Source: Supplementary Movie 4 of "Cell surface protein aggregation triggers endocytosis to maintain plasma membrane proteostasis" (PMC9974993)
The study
The authors ask how cultured human cells handle antibodies bound to receptors on their surface. The main antibody is BS4, which binds two different sites on the receptor HER2 and has four binding sites per molecule. Most of the work uses SkBr3 breast cancer cells, which carry much HER2.

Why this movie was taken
It belongs to the live imaging of the plasma membrane after antibody is added, and gives a 3D view. Cells (probably SkBr3; the movie caption does not name the line) express GPI-anchored GFP, which marks the plasma membrane (green). BS4 labelled with DyLight-650 is magenta. Imaging began immediately after BS4 was added. There is one panel: a rendered volume inside a white outline box. The viewing angle and zoom differ between the first and last frames, so some apparent motion may come from the view. The methods give z-stacks of 3.6 µm in 0.3 µm steps, every 10 s. No clock or scale bar is visible in the frames supplied.

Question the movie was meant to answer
How are the plasma membrane and the bound antibody arranged in three dimensions, and how do they change over time relative to each other?

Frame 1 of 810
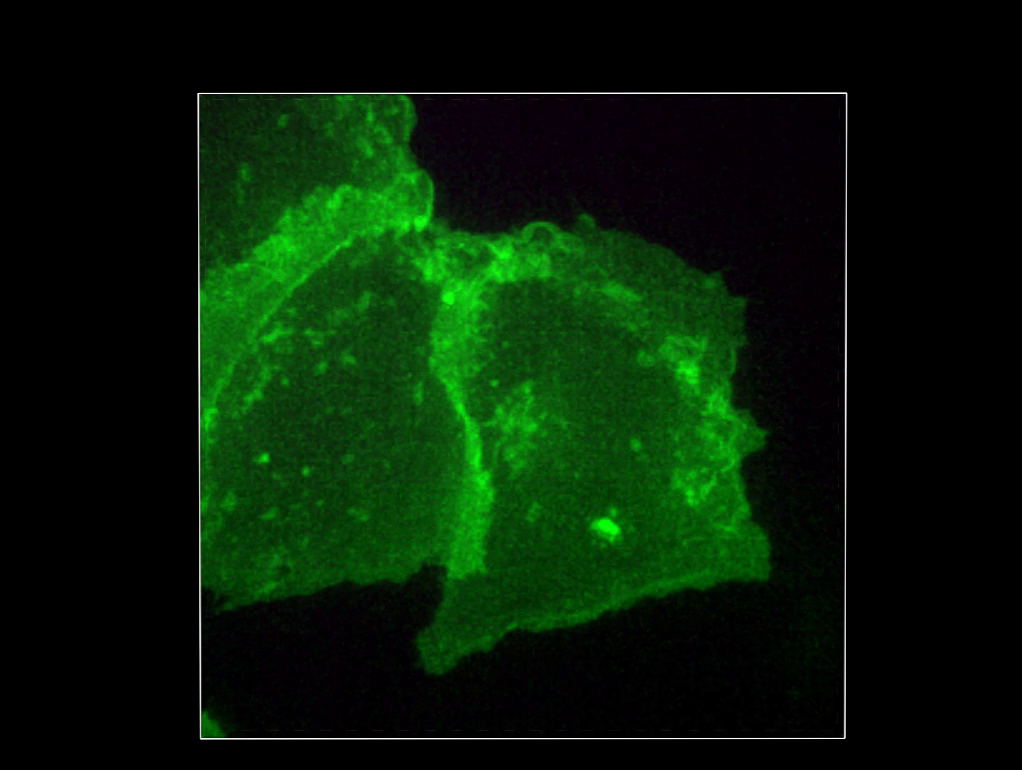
These epithelial cancer cells, probably SkBr3, are spread flat and touching, with GPI-anchored GFP tethered by lipid to the outer leaflet of their plasma membrane. Because the marker follows membrane rather than the receptor, it shows where membrane is stacked, folded or taken inside. In other work, HER2 sits largely at the surface of such cells, concentrates on ruffles and protrusions, and internalises slowly. BS4 has four binding sites for two HER2 epitopes, so one molecule can link several receptors, and those links could extend into clusters. The experiment probes whether such cross-linking merely gathers HER2 or also reshapes the membrane and carries it inward.

At this first time point the cells look spread and attached, and no antibody signal is discernible on them, as expected if BS4 has only just been added. GPI-GFP is strongest in broad bands where neighbours meet, probably because two membranes abut or overlap there. The free margin of the right-hand cell carries curved folds and loops, consistent with ruffles already present before much antibody binds, while its lower edge is smoother. Patches and spots over the cell bodies could be dorsal folds, endosomes or Golgi-associated GFP; this view cannot separate them.

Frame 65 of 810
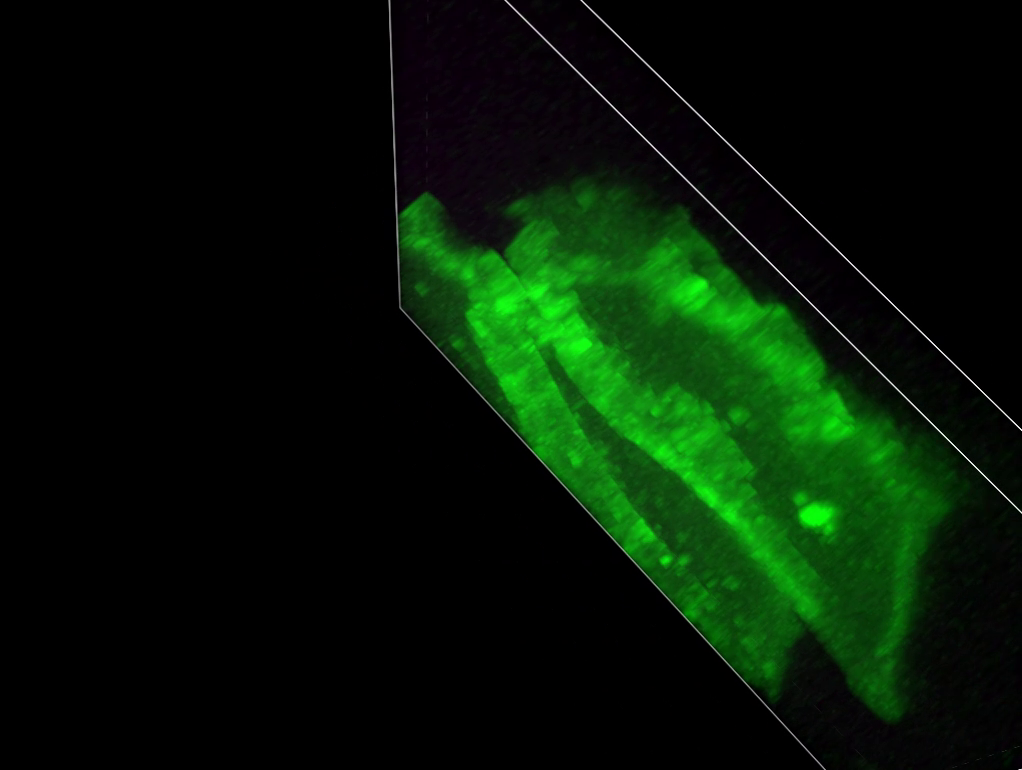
The cells have not visibly remodelled: the same contacts, marginal folds and spots persist in the same relation to one another, so their changed outlines come from the view tilting, and this stretch may even show a single time point.

What the tilt adds is height. The GPI-GFP-rich contact between the two main cells, and the one with their upper neighbour, now look like upright ridges. This supports abutting or steeply overlapping lateral membranes, each adding its own layer of marker. The ruffled free margin of the right-hand cell also has depth, as expected for folds lifting off the substrate, whereas the dim central areas look like a thin sheet. That sheet is probably mostly basal membrane, with the cell top perhaps above the shallow stack. Axial blur exaggerates these heights.

BS4 is still not discernible on the membrane, so these ridges and folds cannot yet be attributed to HER2 cross-linking. They serve as the baseline.

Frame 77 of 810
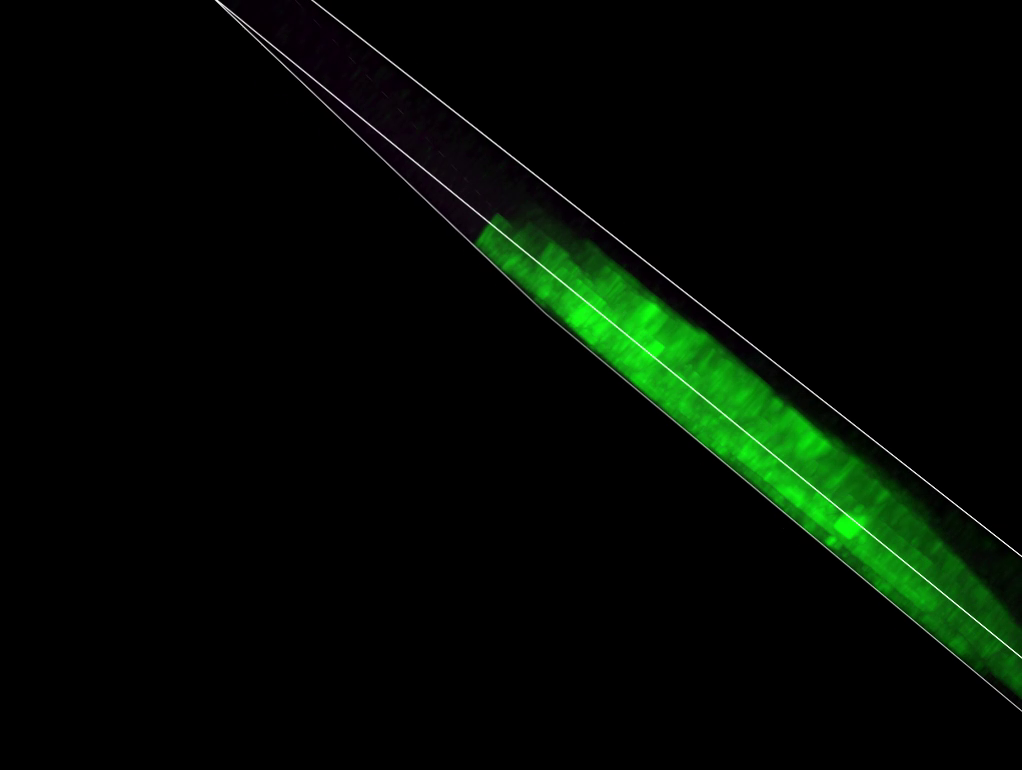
The cells show no visible remodelling: the contact ridges, the folded free margin and the bright spot keep their order as the view swings almost edge-on, probably still within one time point. The GPI-GFP looks stronger only because separate membranes now line up along the line of sight, so it does not report membrane gathering.

Seen from the side, the contacts and folded margin form tall walls across much of the shallow stack, which strengthens the reading of steep lateral membranes and raised folds, although axial blur still stretches them. The bright spot in the right-hand cell stays compact as the view tilts, so it occupies a limited depth. That fits a cluster of endosomes, Golgi-associated GFP or a small local fold better than a full-height wall.

No BS4 is discernible on these membranes. A very faint antibody-channel haze in cell-free space could be unbound BS4 or detector background, so this architecture remains the baseline before any visible cross-linking.

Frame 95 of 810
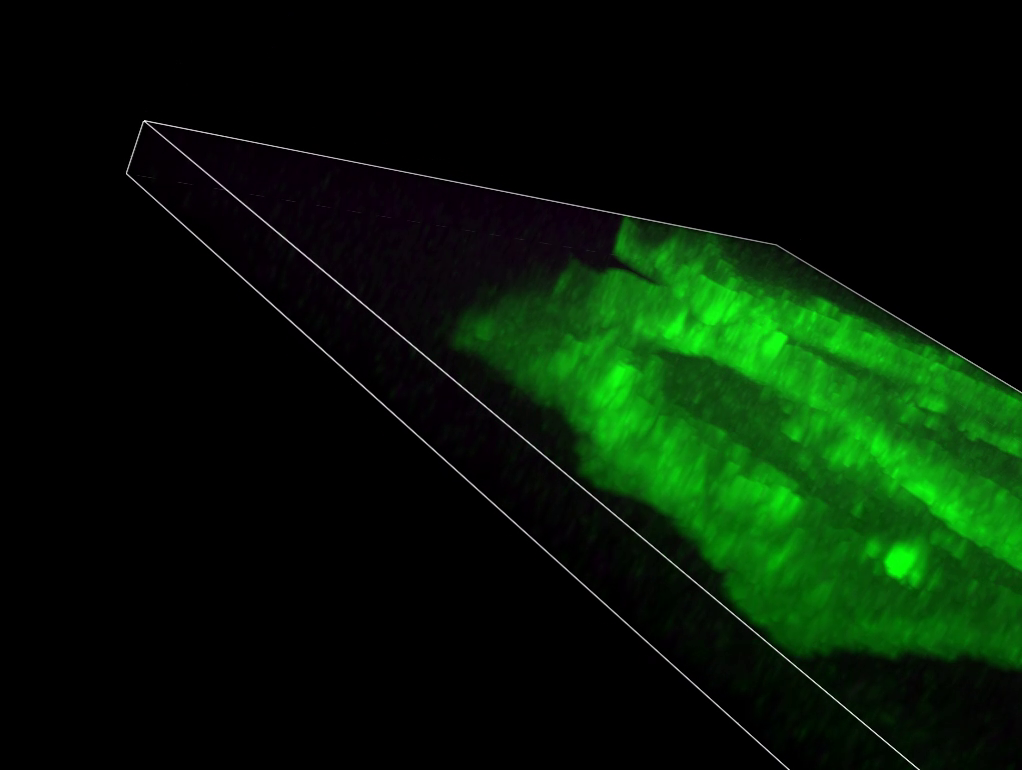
The cells still show no remodelling, and this interval probably remains within one time point. The view has swung through edge-on so that the opposite face of the cell layer now opens up, with the folded margin and contacts in mirrored order.

As the layers separate again, GPI-GFP resolves into strong ridges at the contacts and folded margin, with a dim sheet between them. This supports the earlier reading that the edge-on brightness came from overlapping membranes rather than gathering. A narrow cleft between the ends of neighbouring cells shows that their membranes do not abut along their whole length.

The bright spot now has smaller satellites beside it, which fits a cluster of endosomes or Golgi-associated GFP, though a knot of small folds could look similar. BS4 is still not discernible on the ridges or the spot, so nothing links that cluster to antibody-driven uptake.

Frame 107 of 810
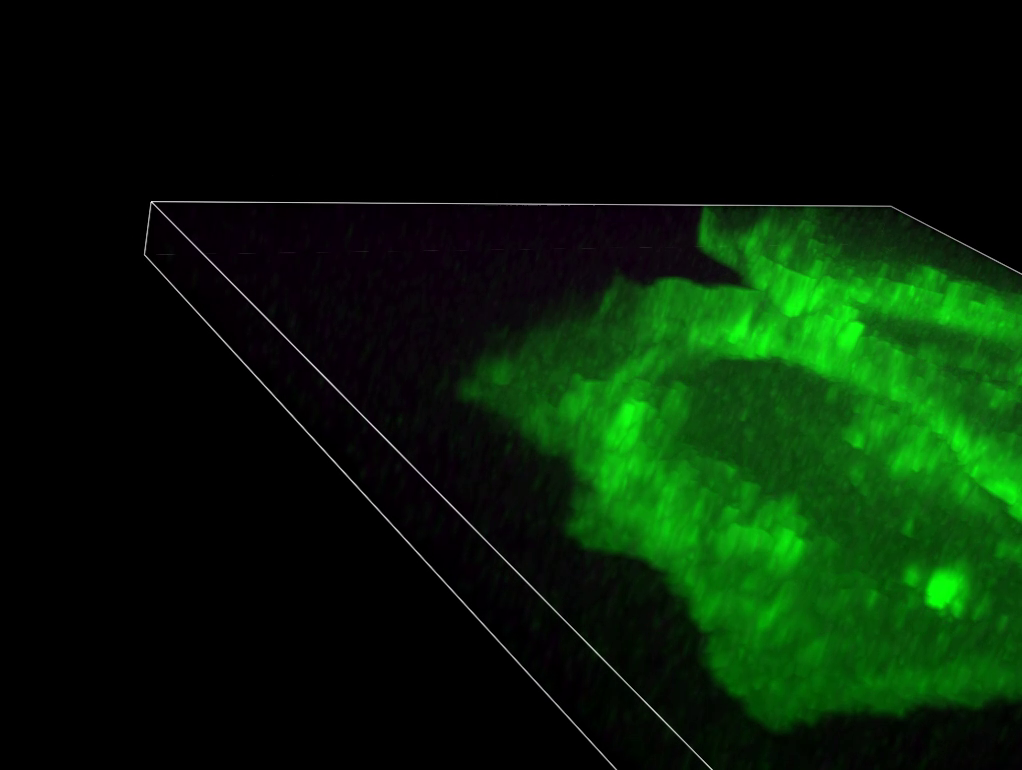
The cells still show no remodelling. Contacts, folds, and the bright spot with its satellite keep their relative positions as the view turns steadily toward face-on, so this is probably still one time point. The apparent widening of the cleft between neighbouring cells comes from the viewing angle, not from cells pulling apart.

The more open view shows that the GPI-GFP-poor centre of the nearer cell is a smooth oval, enclosed by the contact ridge on one side and the folded margin on the other. The nucleus probably lies over much of this area: it would exclude membrane-bound organelles and leave mainly the flat basal membrane within a shallow stack. Without a nuclear marker, a smooth, fold-free area of thin cytoplasm remains possible. Outside the folds, the cell thins into a dimmer, pointed fringe, consistent with a flat lamella carrying few membrane layers.

BS4 is still not discernible on any of these membranes, so this remains baseline architecture.

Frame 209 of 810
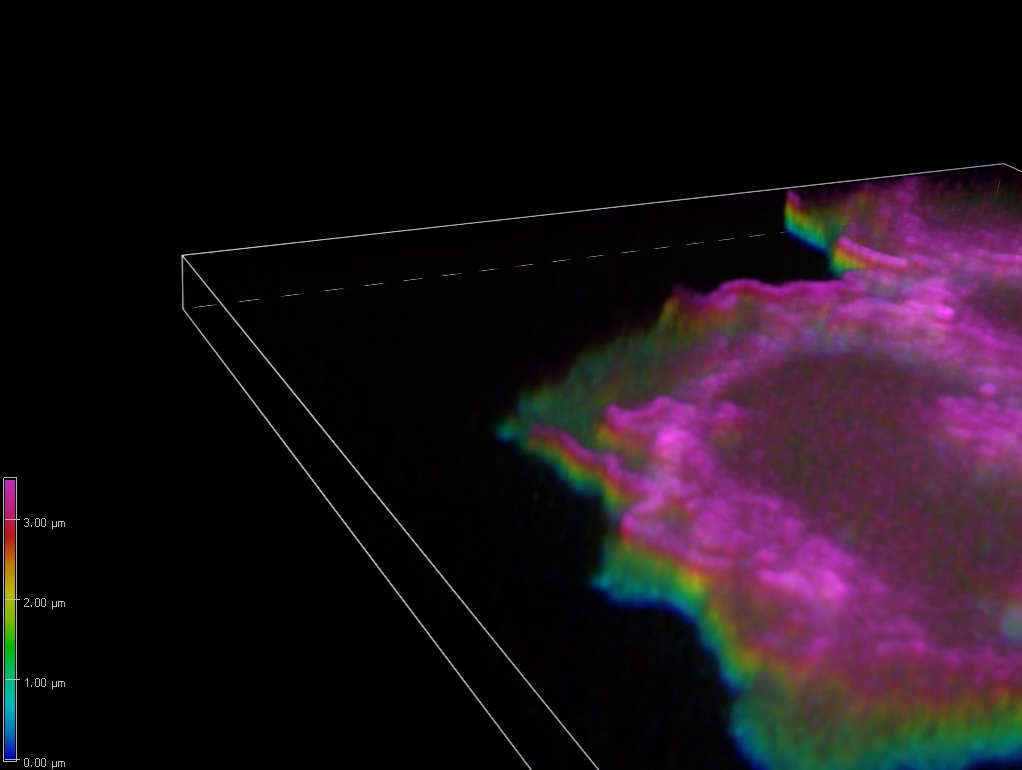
The cells show no remodelling. The contacts, folds and oval centre keep their arrangement, probably still within one time point. The abrupt change is a switch to height coding (0 to about 3.5 µm), so the hue that resembles BS4 now marks the top of the stack and does not show antibody binding.

The code shows how the membrane is layered. The cell's outer fringe and pointed tip carry mostly low signal, supporting a thin lamella on the substrate. Just inside, wavy fold crests and the contact ridges reach 3 µm or more, as expected for ruffles and steep lateral membranes. They may continue above the imaged volume.

The dim oval also carries upper-level signal, so my earlier reading of it as mainly basal membrane now looks too simple. Dorsal membrane or axial blur probably contributes. The GPI-GFP rendering is still fading out beneath the height code, so the pale tint of the bright spot, now at the edge of view, mixes the two and gives no depth for it.

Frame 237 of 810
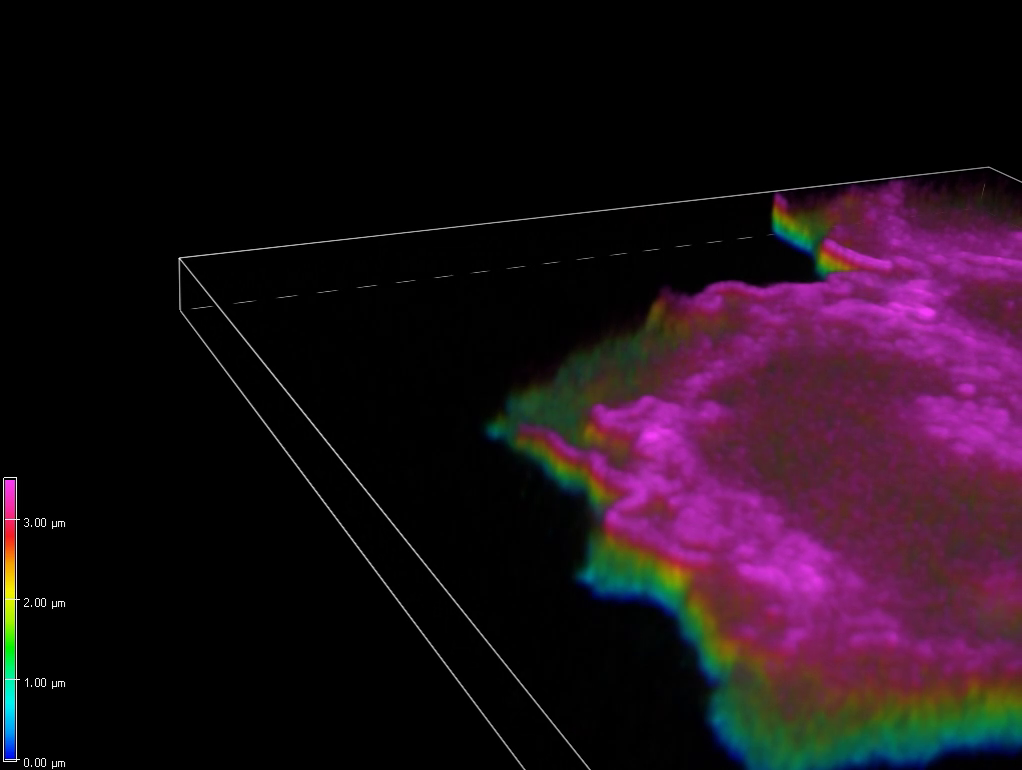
The cells did not move or remodel. The fold crests, contact ridges and oval centre keep their places, and only the height coding comes fully in as the earlier GPI-GFP rendering fades out. The pale spot at the edge of view vanishes with that fade, so its depth cannot be read and an internal compartment, a dorsal knot and a ventral fold all stay possible.

With the leftover rendering gone, the membrane's overall relief stands out. The crinkled folds and the contacts carry signal at the top level, about 3 µm or more, and the stack may cut them off there. Around the free margin, signal runs through every level in a band about as tall as the volume, so much of that edge may be a steep, axially blurred side. Only the dim pointed fringe still looks like a low, thin lamella. The oval mixes mid and upper levels, consistent with membrane arching over a nucleus, though blur could do the same. This coding says nothing about BS4.

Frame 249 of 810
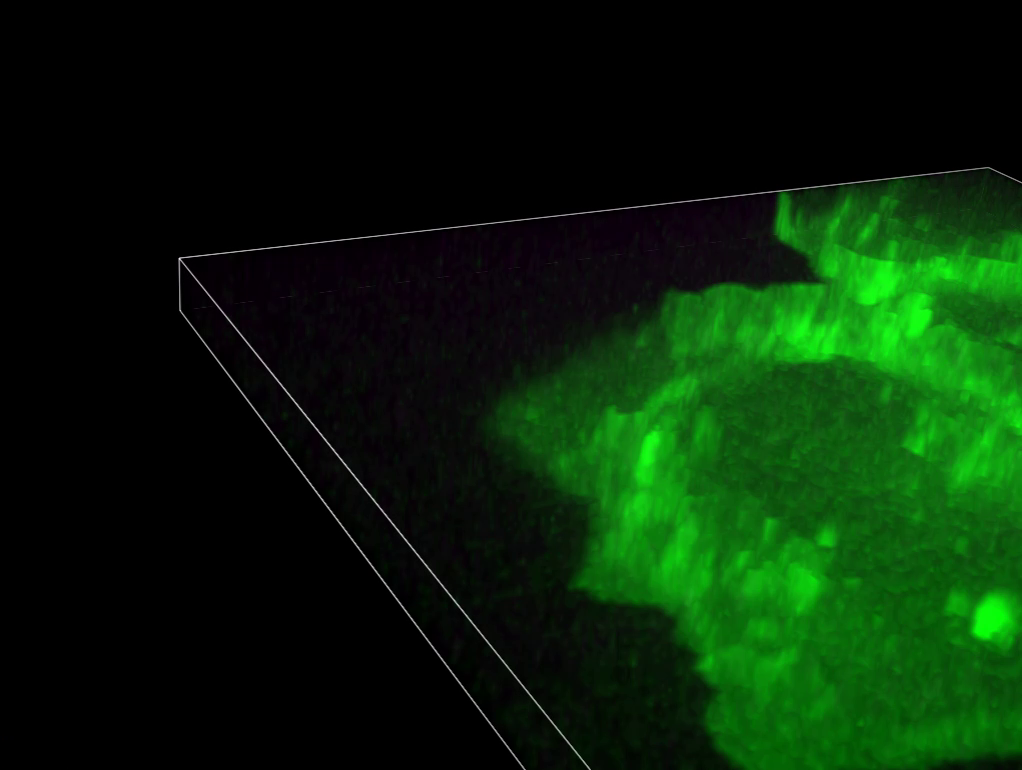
The cells did not remodel. Their pointed fringe, folded margin, contact ridges and dim oval keep their places as the height coding is replaced by the GPI-GFP and BS4 rendering, so this is still probably the same time point. GPI-GFP is strong where the height view showed crinkled crests and contacts, which fits several membrane layers stacked in ruffles and at junctions, with fewer over the oval.

The bright spot returns with its satellites although the height-coded surface showed no matching bright knot. If upper-level signal hid it there, it lies beneath the cell top, as an internal compartment would. A ventral membrane fold or a difference between renderings remains possible.

BS4 is still not discernible on membrane. The faint antibody-channel haze beside the cells could be unbound BS4 or background, so the spot cannot be tied to antibody uptake.

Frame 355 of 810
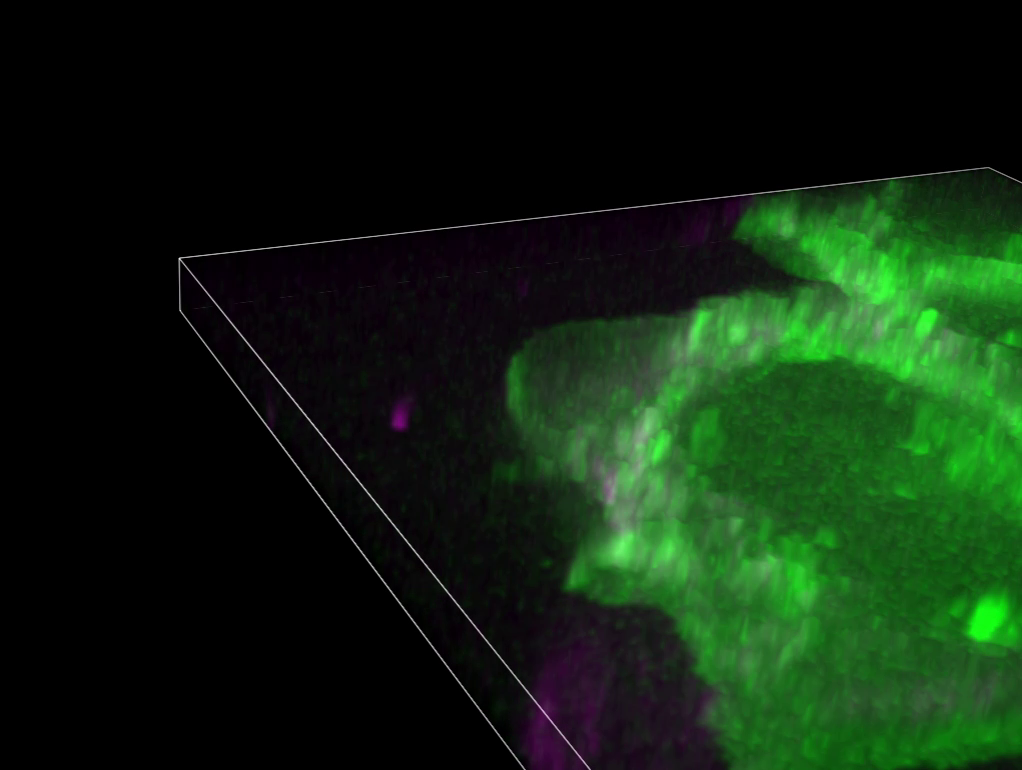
BS4 is now binding the cells, and with the view fixed, membrane movement can at last be read as real. Time advances in steps, about seven ten-second stacks if none is skipped. Antibody becomes detectable within two or three of them and rises together on the folds, the contact ridge and the lobe. Relative to GPI-GFP, the inner lobe takes up about as much BS4 as the folds, and only its outermost part somewhat less. The lamella therefore carries accessible HER2 at this stage, and the brighter folds are largely stacked membrane rather than clusters. The oval gains about a third as much per GPI-GFP.

Meanwhile the pointed fringe pushes out into a rounded lobe with a GPI-GFP-rich rim, a mobile lamella probably driven by actin. Its rim then stops and begins to move back inward. The folds beside it rearrange, and the neighbour's blunt end becomes tapered. A companion recording of this cell before antibody shows the same protrusion and withdrawal, so BS4 is not needed for it.

The bright spot stays without obvious BS4. In that earlier recording it appears abruptly, about 12 minutes in, so it predates antibody and is not explained by BS4 uptake. BS4 also builds up beyond the GFP-marked cells, as a compact spot (probably debris or an aggregate on the substrate) and a broader patch on a HER2-bearing cell lacking GPI-GFP.

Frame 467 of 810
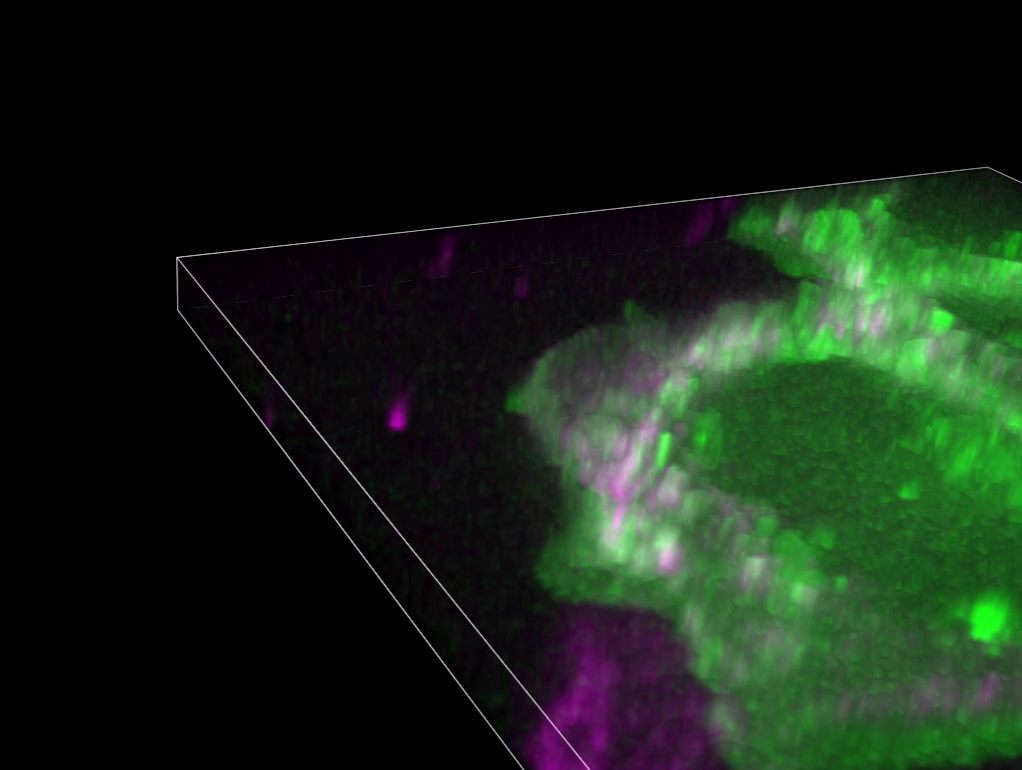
The lamella is now drawing back while BS4 keeps loading onto it. The lobe's bright rim moves steadily inward at each time step and changes from smooth to angular and pointed, whereas the fringe beyond the lower folds spreads outward. Over the same roughly 40 seconds, BS4 on the folds rises about two and a half times, and on the lobe in near proportion, so receptor is still exposed on the withdrawing sheet. Its withdrawal can carry bound receptor toward the folds.

The label is also becoming patchy: a pale tint resolves into streaks and compact foci on the folded margin, and strengthens along the contact ridge and the base of the lobe. This fits HER2 being gathered by the inward-moving membrane, by cross-linking into clusters, or by both.

BS4 does not simply track membrane amount. A GPI-GFP-rich rod and rounded body beside the oval, and the persistent bright spot, show little BS4, so they are probably poor in HER2 or not exposed to antibody. The oval also stays nearly unlabelled; its dorsal surface may lie above the stack. The cell's long smooth edge, in contrast, gains a BS4 stripe. Stronger BS4 beside the GFP-expressing cell comes from a HER2-bearing, GFP-negative neighbour. Uptake is not demonstrated.

